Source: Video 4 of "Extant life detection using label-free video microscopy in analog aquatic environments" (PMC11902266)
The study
The authors use a field-built digital holographic microscope to film natural water and ice samples from many sites, and test whether motion, shape and optical properties can be used to recognise living microbes without labels.

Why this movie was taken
It is the recording of seawater from Newport Beach, California, the temperate seawater site, filmed without added nutrients or heating. The sample is a natural mixture of unidentified microbes and other particles. There is no stain: grey levels come from images reconstructed from 405 nm laser holograms (whether amplitude or phase, and one depth or a projection, is not stated). In amplitude images, chlorophyll absorbs this light and looks dark; small transparent cells have weak contrast. Particles may also drift with the fluid, sink, float or jiggle by Brownian motion. Single panel; the number at top left runs from 0 to 300 and appears to be the frame number. The paper's videos play at 15 frames per second unless noted; the recording interval of this one is not given. Scale bar 10 µm.

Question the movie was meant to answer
What objects are present in this seawater, and does any of them move in a way that passive motion would not explain?

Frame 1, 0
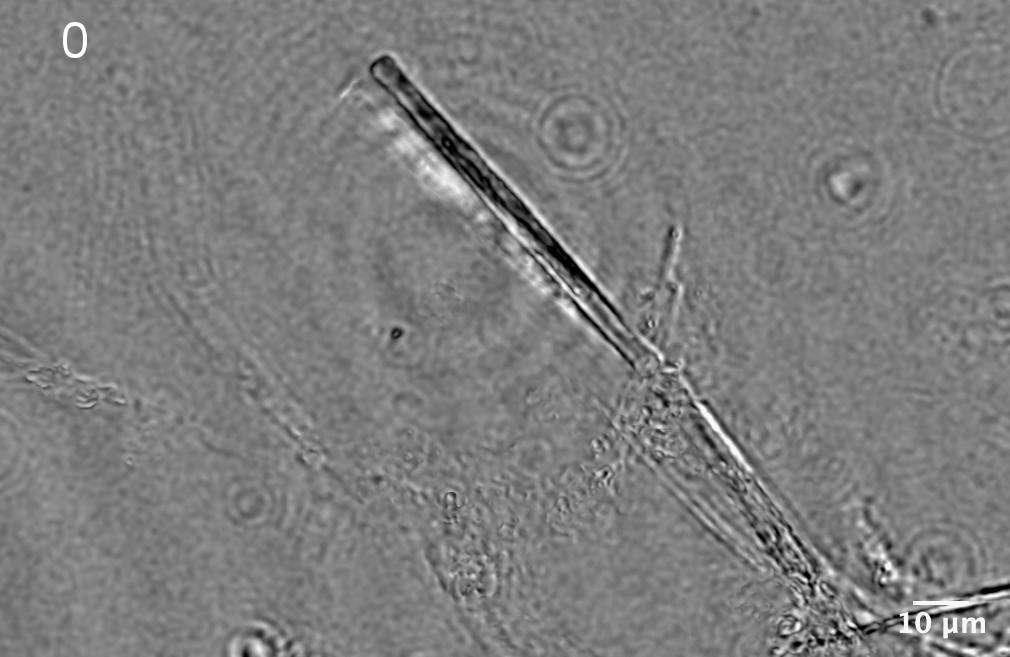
The sample is a small community of marine microbes and detritus in untreated seawater. Its largest member is a stiff, straight-walled rod several tens of micrometres long and a few wide, probably a pennate diatom, though the frame cannot identify it. Such a diatom lives inside a rigid silica case and photosynthesises with plastids. Dark, uneven material fills much of this rod, as pigmented plastids absorbing 405 nm light would, while the end nearest the debris is paler; if contrast comes from phase instead, dense cytoplasm could look similar. The rod's lower end meets a granular clump, and beyond it lies a paler elongate body, possibly an emptied case or another cell. The clump and faint strands nearby may be detritus held together by mucilage, the sticky polysaccharide many diatoms and bacteria secrete. A short, thin rod projects beside the junction, and a tiny dark particle lies apart from the rod; either could be a microbe or debris. Ringed objects are particles out of focus.

Some raphe-bearing diatoms glide on surfaces, and many bacteria and protists swim with flagella. The recording tests whether anything moves independently of neighbours drifting, sinking or jiggling. For now, form and apparent contents suggest a cell, but one frame cannot show motility or viability.

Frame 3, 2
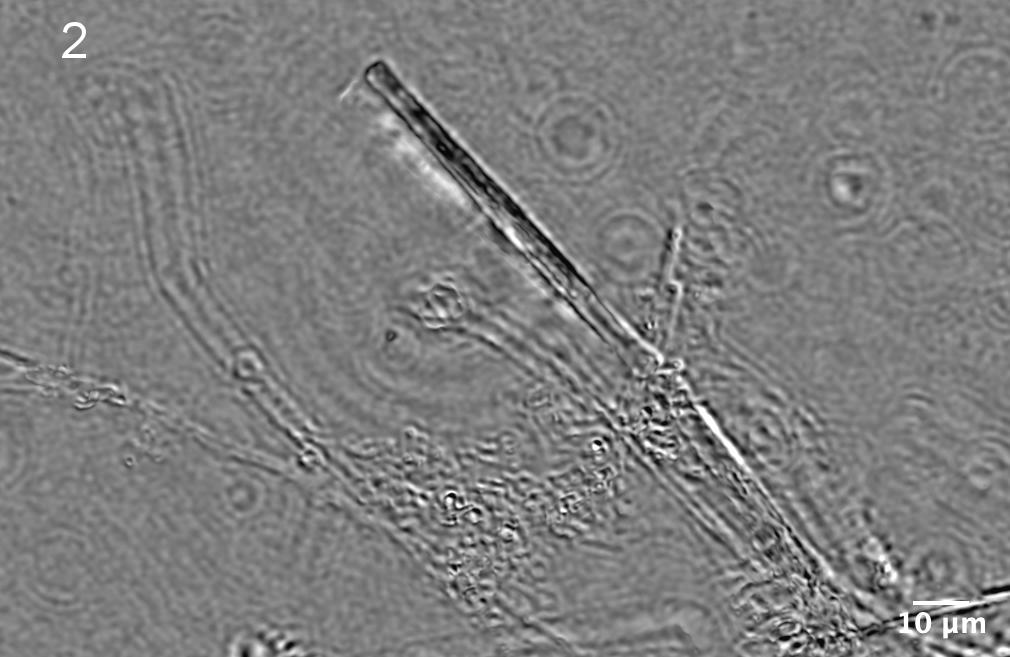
The aggregate shifts slightly, apparently by passive motion, and more of its structure becomes visible. The large rod's free end swings by about 1.5 µm while its attached end barely moves, as a cell tethered to debris would if fluid or the clump nudged it. The tiny particle shifts about a micrometre in roughly the same direction and loses contrast. Flow, Brownian motion or a change in depth could explain this, so it is not evidence of swimming.

Near the rod, a long, kinked, double-edged strand, a granular mat and a rounded body several micrometres wide on a stalk-like strand become distinct. All were faintly present or strengthened almost in place within two frames, too fast and too widely for growth, so focus or background subtraction probably revealed them. The strands could be filaments, empty sheaths or mucilage; the rounded body might be a stalked protist or a cell cluster, but it shows no contraction or beating.

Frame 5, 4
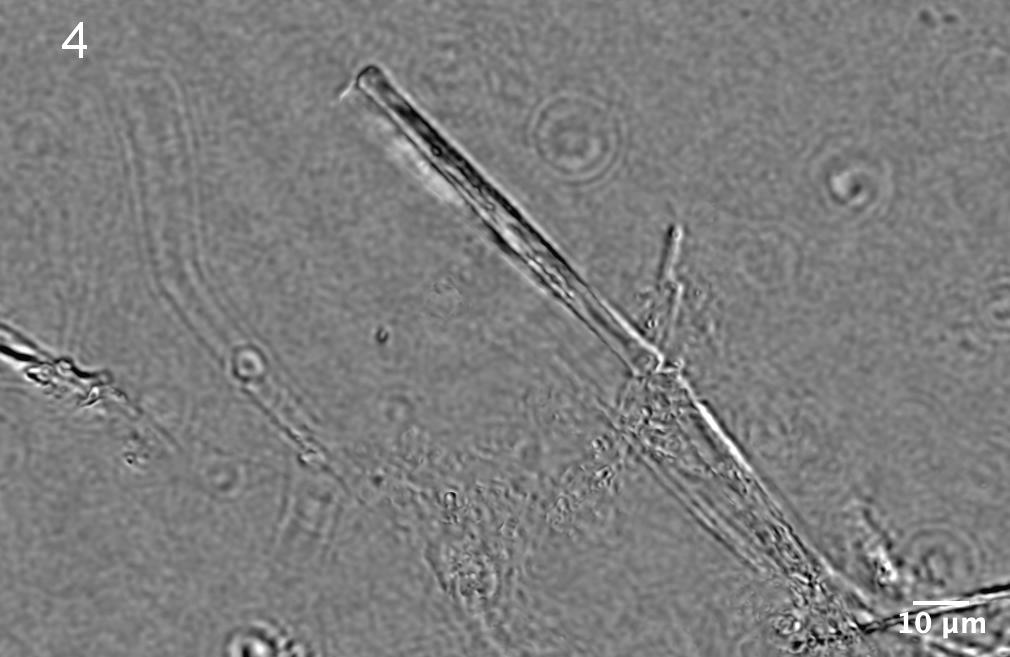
The tethered rod keeps pivoting on its clump: its free end swings nearly two micrometres the same way as before, while its base stays nearly fixed. The loose particle beside it shifts a little over a micrometre in roughly the same direction, so gentle local flow probably pushes both. Ringed particles farther off barely move; they may lie at depths where the water is slower, or be stuck to a surface. Diatom gliding would carry the whole rod along its length, which does not happen. The rod's dark contents stay in its outer half, with no clear plastid movement.

The rounded body fades where it stands, leaving only a trace, and shows no contraction, which weakens the stalked-protist idea. The granular mat and kinked strand also fade, while another debris-laden strand sharpens. Such widespread change within two frames suggests a change in focus or background subtraction, not cells leaving or breaking down.

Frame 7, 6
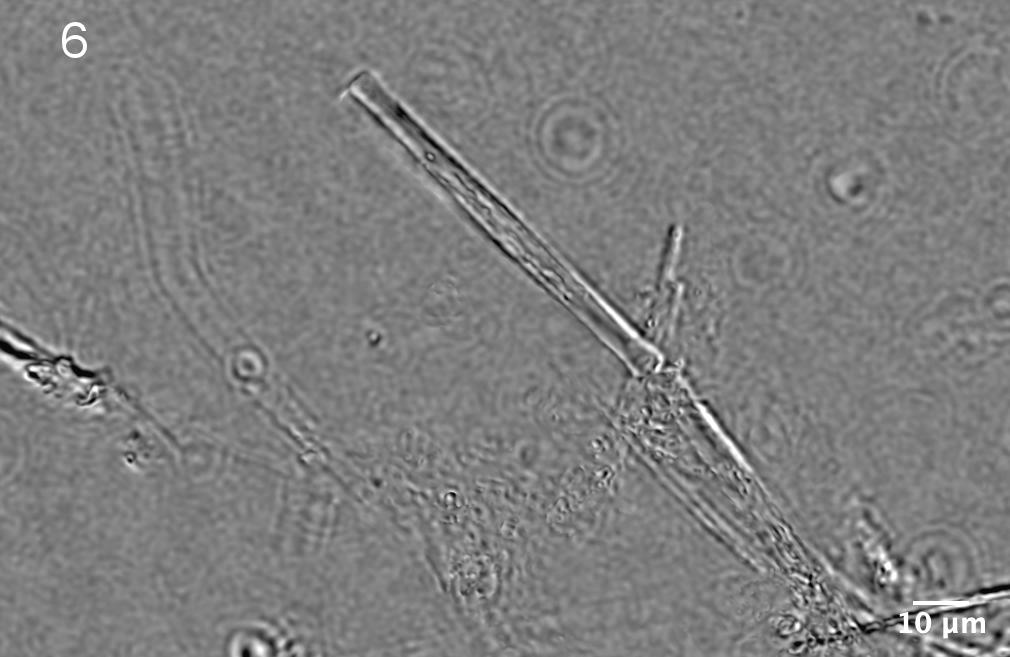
The tethered rod pivots further about its clump. Its free end moves nearly two micrometres the same way as before while its base holds, and the loose particle moves a similar distance in a similar direction. That shared motion still fits gentle flow pushing a stiff, anchored cell, and neither object does anything that needs self-propulsion.

The rod's dark contents fade sharply within two frames, as does the bright patch beside its outer half, exposing fine granules along its interior. Plastids would be unlikely to lose pigment this fast. More probably, the rod is swinging into a bright ghost left by background subtraction, which would cancel its own darkness. The earlier use of darkness and paleness to map plastids was therefore too confident, although a ghost of this kind would itself suggest real dark contents. A small round granule in the outer third, possibly a lipid droplet, travels with the wall, so the rod shows no evident cytoplasmic streaming.

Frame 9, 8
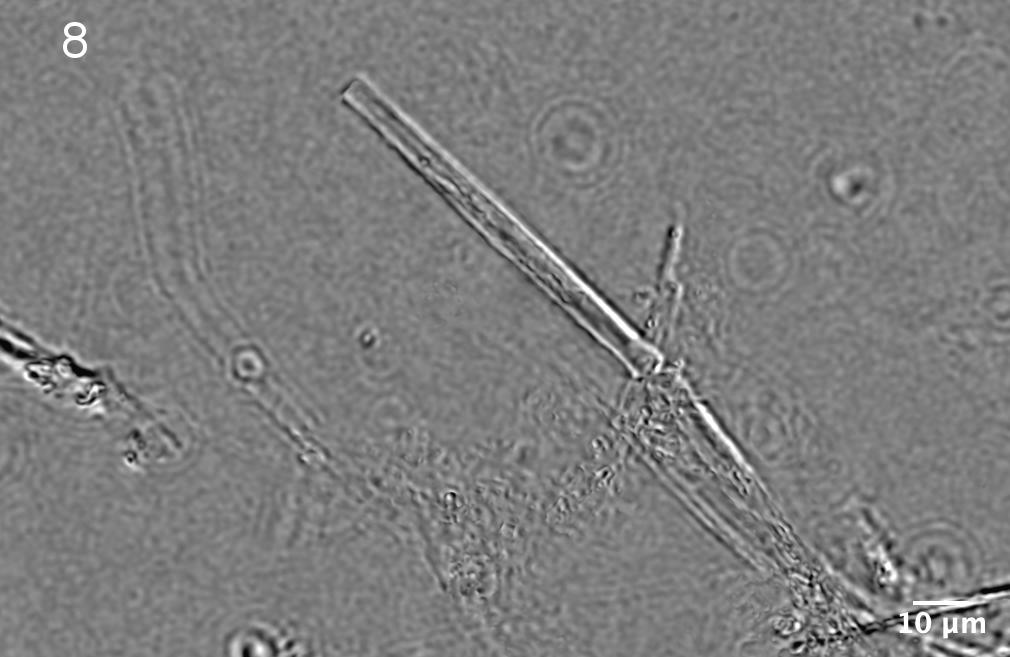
The large rod keeps yielding to the water while the clump holds its base: its free end swings about 1.5 µm the same way, slightly less than over the previous interval. The loose particle drifts a similar distance in a similar, mostly sideways direction, and a faint out-of-focus particle on the rod's other side also shifts by nearly a micrometre. An object on each side moving much the same way makes shared flow more likely than propulsion by any one of them. The earlier note that the ringed particles barely move now holds only for some; those still fixed may be stuck to a surface or in slower water.

Inside the rod, the small granule keeps its distance from the tip, so no cytoplasmic streaming is visible. The granular interior persists while the remaining darkness near the tip fades and the trailing wall brightens. Background subtraction or a slight tilt probably explains this better than pigment loss. The rod still looks like a cell with contents, but nothing shows it is alive.

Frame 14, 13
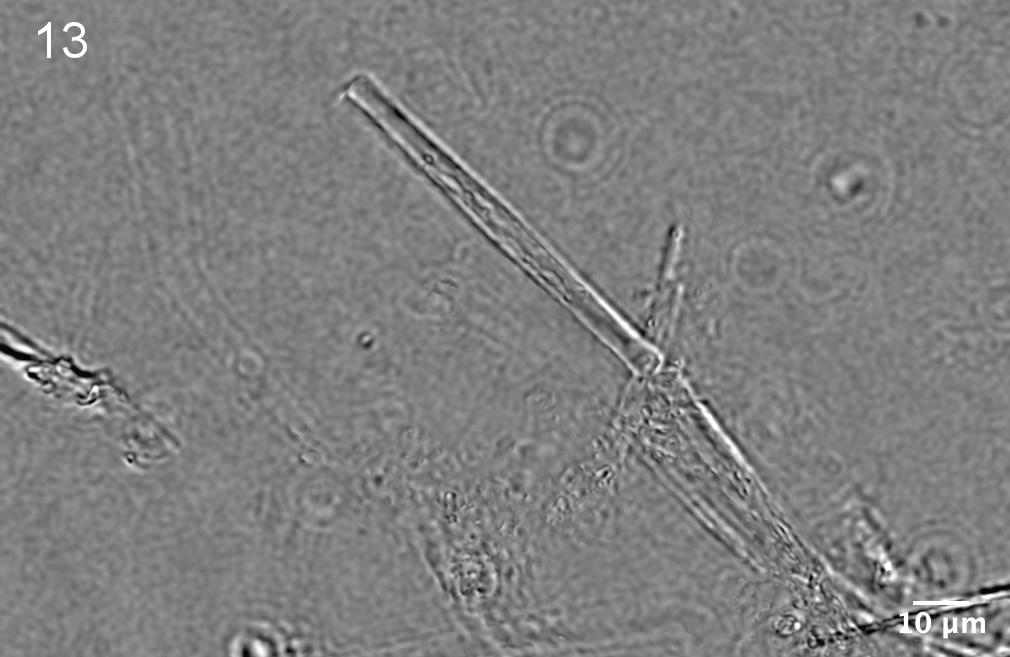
The tethered rod reverses its swing. Within about two frames its free end stops, then drifts back, ending nearly a micrometre short of where it began this interval, while its base stays in the clump. The loose particle slows and turns at almost the same moment, edging back about half a micrometre, and a faint out-of-focus particle across the rod also turns back. Three separate objects, on both sides of the rod, are more likely to reverse together because the water slackens and returns than because each propels itself. The clump and the particles that were already still do not shift, so this is not a movement of the whole view.

Inside the rod, fine, uneven contents now show more clearly along the middle, and the small granule keeps its place relative to the tip. A dark streak returns along the outer third, too soon for new pigment, so the earlier fading was probably optical. Its contents are consistent with plastids or cytoplasm, but show no streaming.

The kinked strand and rounded body briefly strengthen, then fade in place without contracting, more like a change in focus or background subtraction than behaviour.

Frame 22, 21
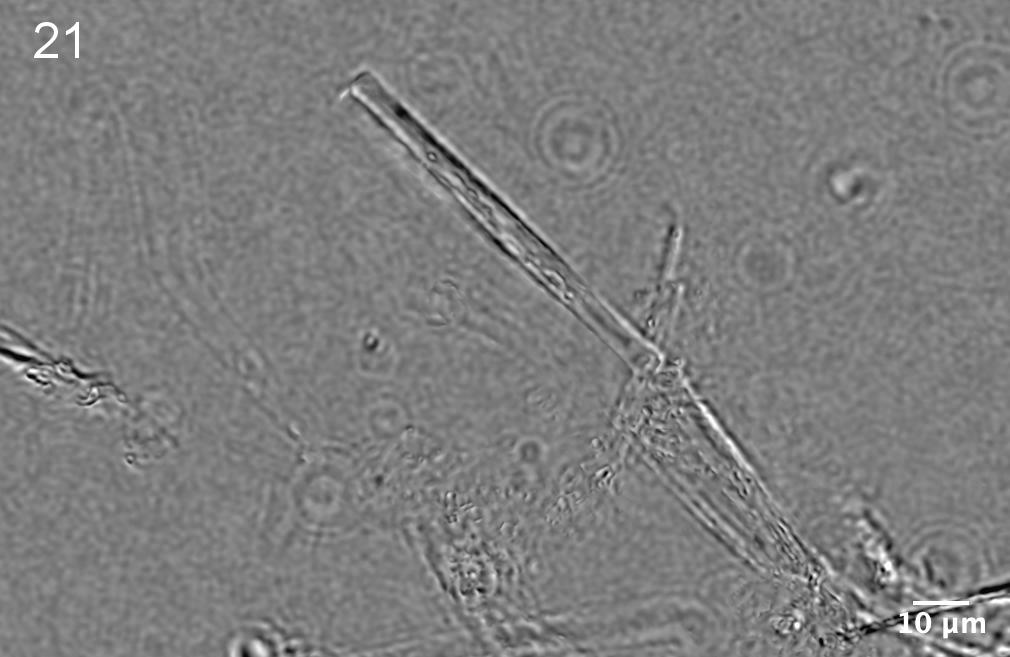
The tethered rod continues its slow return under a weak push from the water, while its base stays held by the clump. Its free end moves back just under a micrometre in eight frames, and the loose particle goes back a similar distance in roughly the same direction. The faint out-of-focus particle across the rod also keeps returning. That fits slow backflow, with Brownian jiggle added for the particle, and needs no swimming. The rings around the loose particle change as it moves, suggesting it has also shifted in depth.

Inside the rod, the small granule near the tip and a second one toward the base travel with the walls and keep their spacing, so no cytoplasmic streaming shows over this interval. The dark streak deepens steadily along the wall now leading and gains a dense spot near the tip, while a pale fringe grows along the opposite wall. This paired change suggests background subtraction revealing real dark contents, possibly plastids, as the cell moves away from where it lies on average; pigment need not be made or moved. The cell has visible contents, but still shows no activity of its own.

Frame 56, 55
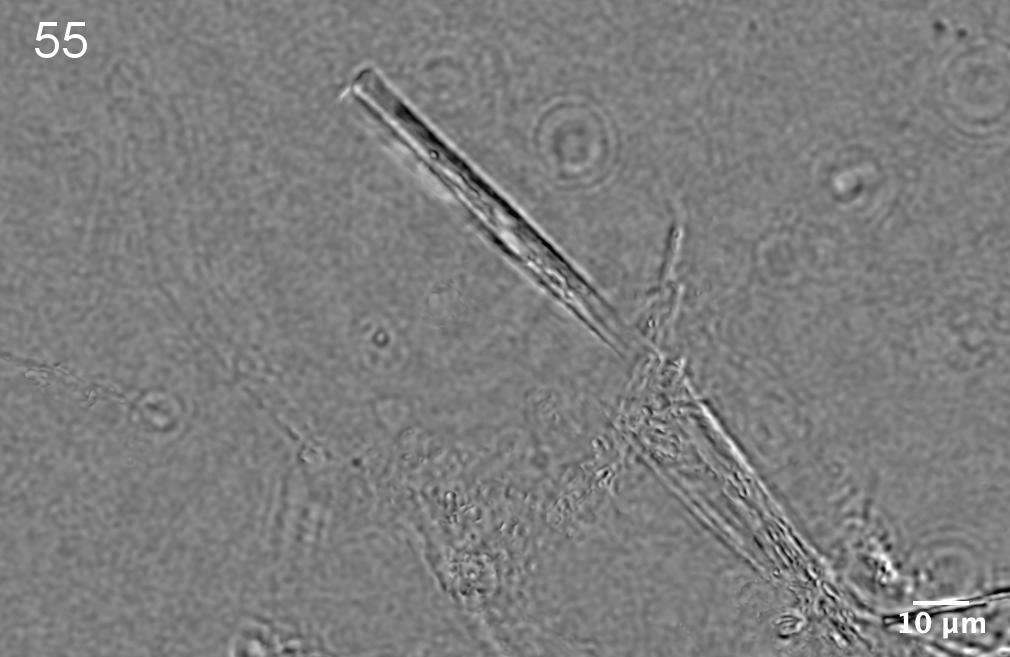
A small microbe is swimming in the open water between the loose particle and the granular mat. A compact dark body one or two micrometres wide can be followed from about clock 26: it runs one way until 36, doubles back by 40, turns aside toward the loose particle until about 50, then reverses sharply and is heading away at 55. Its faster legs cover 2–3 µm per frame. Flow would carry neighbours along, and Brownian motion would not make straight legs with sharp turns, so self-propulsion, probably by a flagellum, is the best reading. In other work, marine bacteria with one flagellum often run and reverse (PMC12173485), but a tiny flagellate is not excluded.

Meanwhile the tethered rod comes almost to rest, its free end and inner granule shifting only about half a micrometre over 34 frames. The loose particle moves nearly 3 µm, retracing part of its early drift, slowly enough for weak backflow plus Brownian motion.

Inside the rod, the dark band deepens along the same wall while granules hold their spacing. Basal walls and the distant strand fade in place, so this is probably optical. The rod shows no gliding or streaming.

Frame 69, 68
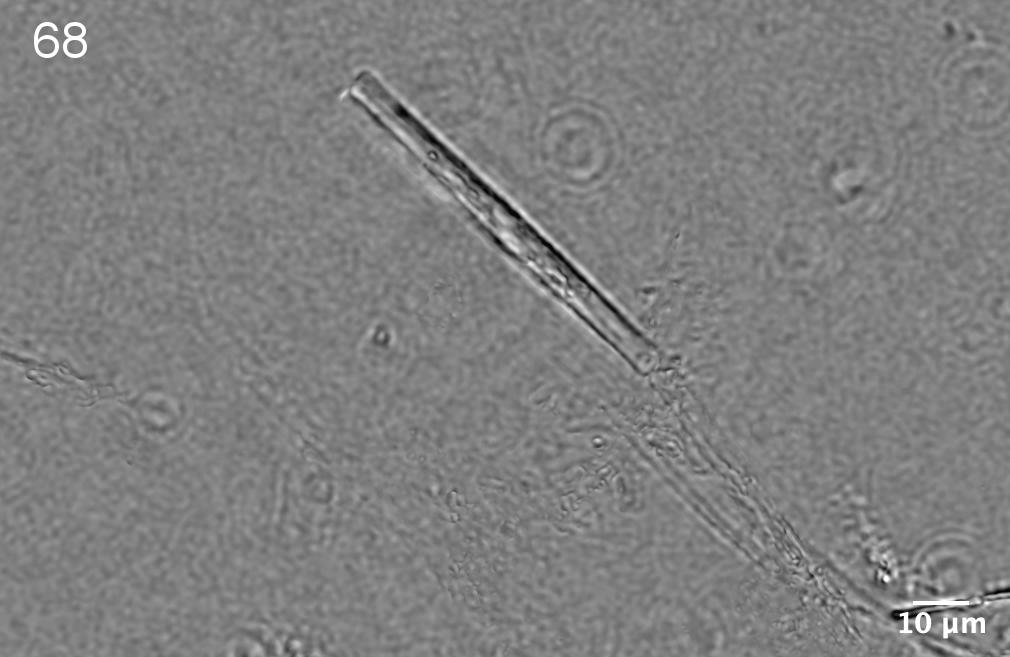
The small swimming microbe keeps to its last heading, away from the loose particle, at about 2.4 µm per frame until about clock 59, then slows and fades from view by about 62, probably by leaving focus. The rod's tip and internal granules shift by less than half a micrometre over the whole interval, so the water was not carrying it.

The tethered rod stays nearly still while its basal end comes into view. The walls, which had faded near the clump, can now be followed to a blunt end containing a small rounded structure. Because the granules do not advance, the rod is being revealed rather than growing or gliding. It measures about 70–75 µm, and its end meets the clump with no sign of passing through it. This continuous, closed outline supports a diatom-like case, but does not identify the cell.

The clump, granular mat and thin side rod fade largely in place. The paler elongate body loses its outlines, then partly regains them, as changing background subtraction would produce; detachment or breakdown would not readily restore them. The loose particle lingers and a ringed particle creeps about a micrometre, within reach of Brownian motion or weak drift.

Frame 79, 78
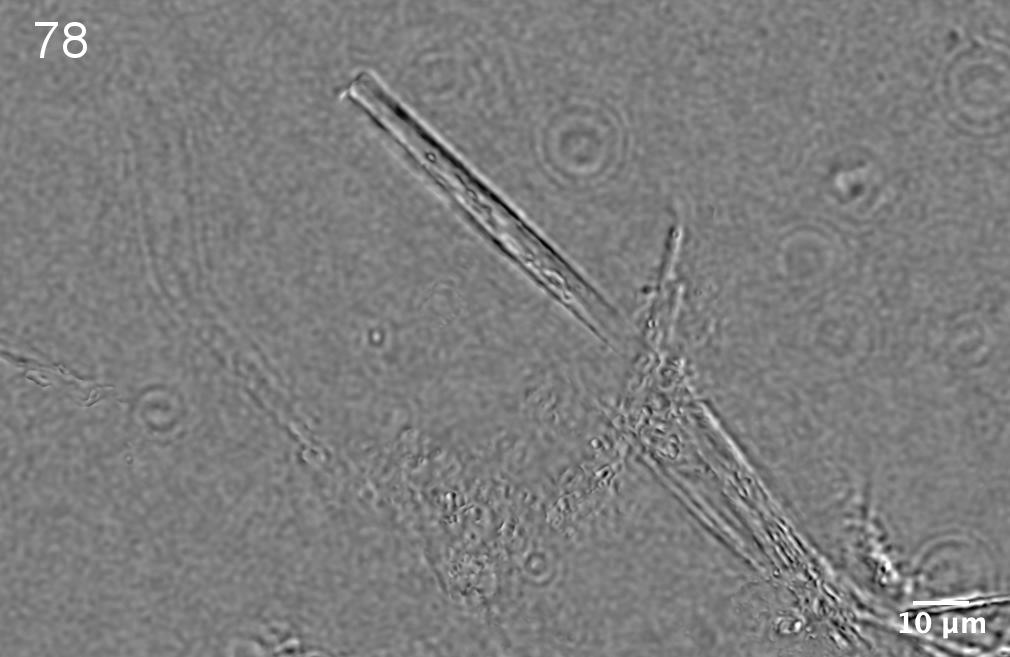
The debris-bound community stays nearly still. The thin side rod, granular mat, long double-edged strand and walls of the paler elongate body return almost at once, just before clock 78, after remaining faint throughout the interval. The side rod reappears beside the same junction, so its earlier fading was not detachment. Growth or swimming would not bring back so many separate structures together.

The large rod's basal walls fade just as abruptly, while its tip and internal granule shift by less than half a micrometre. The cell has not shortened or withdrawn. A new background reference probably cancels the still base while uncovering other material; tilt alone would not explain both changes. The paler body now shows several lengthwise lines with granules between them, so it could be a bundle of filaments or cells as well as an empty case. The loose particle moves by under a micrometre, within reach of Brownian motion or weak drift, and nothing moves under evident self-propulsion.

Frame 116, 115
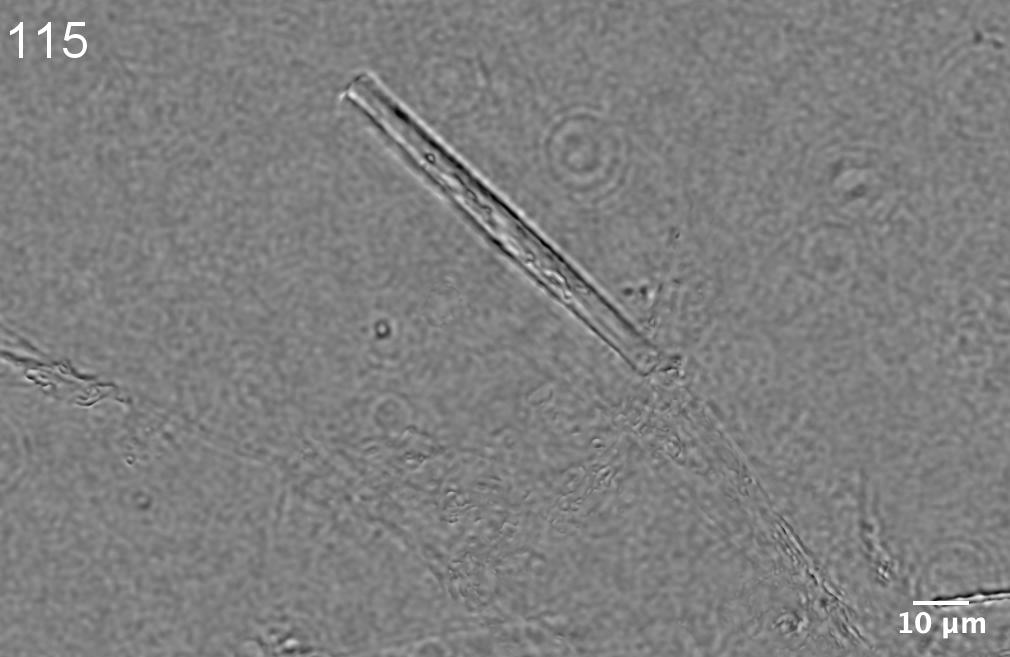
A microbe swims past the side rod while the tethered rod rests. From about clock 90 a small body beyond the side rod moves toward that rod's free-end side at a little over 1 µm per frame, sharpening and then blurring as its depth changes. It lingers near clock 103–106, then turns and crosses the side rod toward the large rod, about 24 µm in eight frames. Neither the rod nor the loose particle is carried along, so flow does not explain it and swimming does.

The tethered rod's tip and contents hold position, so neither gliding nor cytoplasmic streaming shows. From about clock 103 its basal walls return as far as the same blunt end seen at clock 68, supporting a fixed cell of constant length. The side rod, granular mat, double-edged strand and paler body fade in place from about clock 90, while the distant debris-laden strand strengthens. Rolling subtraction alone should also erase the resting rod, so a reference including times when it lay elsewhere is more likely.

The loose particle moves about 1.5 µm tipward, and a ringed particle across the rod similarly far roughly the opposite way; Brownian motion or slow shear is enough for both.

